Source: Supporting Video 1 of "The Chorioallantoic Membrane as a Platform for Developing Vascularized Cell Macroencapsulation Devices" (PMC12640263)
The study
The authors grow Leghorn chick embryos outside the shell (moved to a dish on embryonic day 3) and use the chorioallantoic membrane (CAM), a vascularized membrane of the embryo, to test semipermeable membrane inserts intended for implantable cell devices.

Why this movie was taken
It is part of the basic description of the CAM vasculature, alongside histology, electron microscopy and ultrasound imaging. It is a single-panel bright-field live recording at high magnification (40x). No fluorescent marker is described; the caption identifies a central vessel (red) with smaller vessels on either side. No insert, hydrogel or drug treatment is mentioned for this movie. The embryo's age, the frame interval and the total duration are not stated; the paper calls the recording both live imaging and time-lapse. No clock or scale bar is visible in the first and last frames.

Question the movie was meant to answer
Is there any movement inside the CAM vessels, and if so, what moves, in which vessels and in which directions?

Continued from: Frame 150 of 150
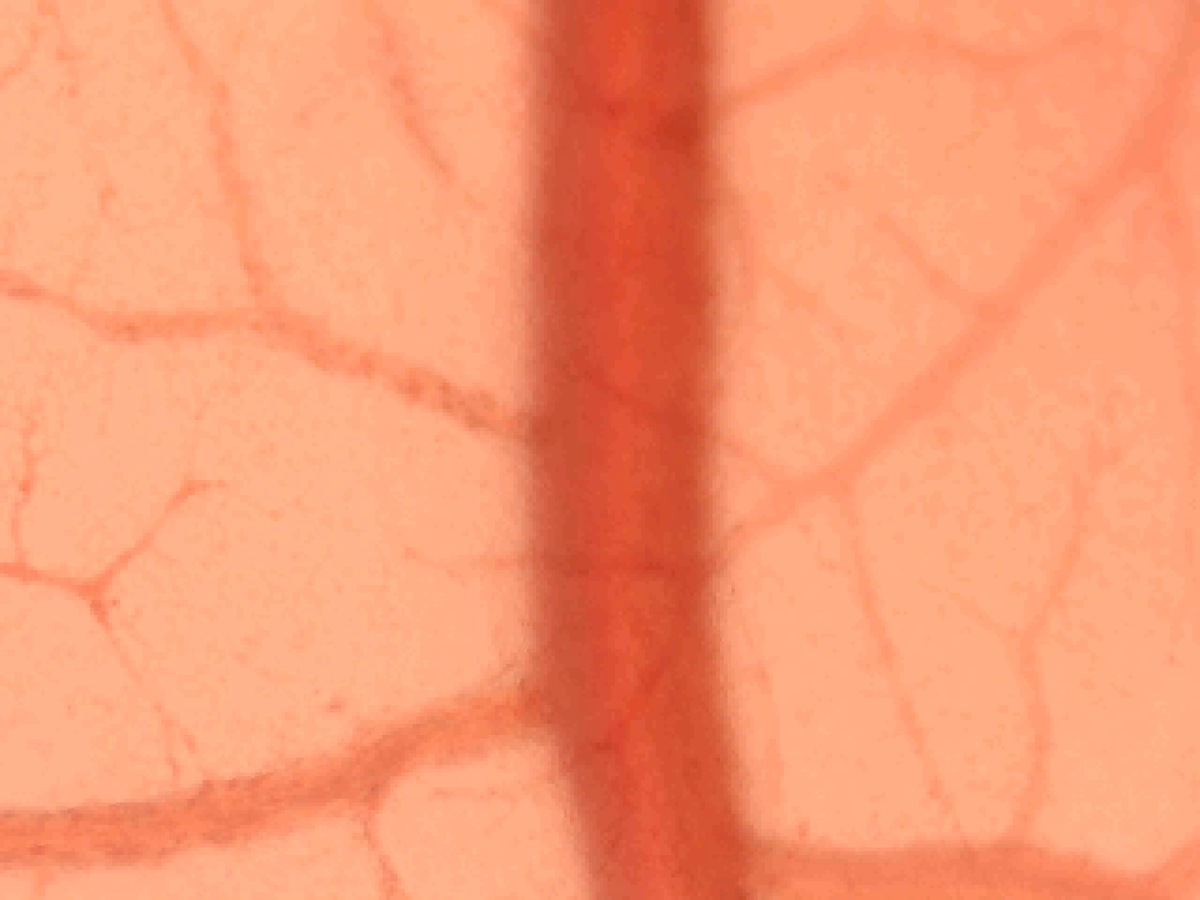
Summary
The chorioallantoic membrane is the chick embryo's respiratory surface. From other work, the heart drives blood through allantoic arteries, a gas-exchanging capillary plexus and returning veins. Here, haemoglobin in erythrocytes makes the vessels visible. A broad trunk receives narrower branches on both flanks, while finer vessels cross it at another depth.

The trunk's width holds from frame 1 to 150, varying by about one percent, with no evident vasomotion, but its blood pulses. A pale central stream below the lower flank junction is lost and regained 22 times, every 6.6 frames on average (for example 7, 14, 20, 28, 34, 87, 93, 106, 126, 139 and 146). The recording refreshes every ten frames, with repeated images, so it does not produce this rhythm. Erythrocytes in the flank branches run toward the trunk, stall one or two frames before each loss, and then run again. Slow cells appear as grains and fast ones as smooth streaks, though focus and compression contribute. The whole bed shifts sideways until about 46 and later largely back, and also drifts along the trunk, from membrane, embryo or stage movement.

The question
Yes, there is movement inside the vessels, and the moving material is erythrocytes in plasma. In the upper flank branch, clusters travel toward the trunk, about a quarter of the branch's width per frame at the fast phase and almost nothing at the slow phase (34–39, 92–98), while tissue alongside stays still. One of the two vessels feeding this branch clearly moves the same way, and so does the lower flank branch; the other small feeder goes forward on balance but backward briefly at the low point of the pulse (45–46, 52–53, 85–86). In the trunk single cells cannot be followed, but each front of darker blood moves from the lower end toward the upper flank branch at about nine tenths of a trunk width per frame (34–36, 93–95). The large opposite lower branch probably also drains into the trunk, on weaker evidence. Vessels converging on a larger one make the trunk a collecting vessel, probably a vein. The oblique vessel's texture shifts weakly toward the trunk and that of the transverse crossing vessel onward to the other flank, so they may be arterial; one dark patch there stays put from 131 to 141. Direction in the other crossing vessels is not resolved.

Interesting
First, a probable vein carries a strong rhythm. The heartbeat is the likely driver: if the recording plays near 25 frames per second, which is not stated, the rate would be about 230 per minute, within the 160–300 reported for chick embryos (PMC7472362). Confidence is high for the rhythm and moderate for the heartbeat. A simultaneous heartbeat recording with known frame times would test this.

Second, pale and dark streams run side by side, and the dark column from the opposite lower branch spreads across the trunk once per pulse, just after the branches stall. Unequal, out-of-step inflow from tributaries could do this. Confidence is moderate. High-speed particle velocimetry in each tributary would show it.

Third, fine vessels cross the trunk and reach the oblique vessel (65, 150), and their beads sharpen in step with the pulse, more than the tissue beside them. They may be an arterial network interlaced with the vein, moved through focus by each pulse. Arteries and veins interlace in this membrane (PMC6303259). Confidence is moderate for separate depth and low to moderate for artery. A fluorescent intravascular tracer with confocal sectioning would show connections and filling order.

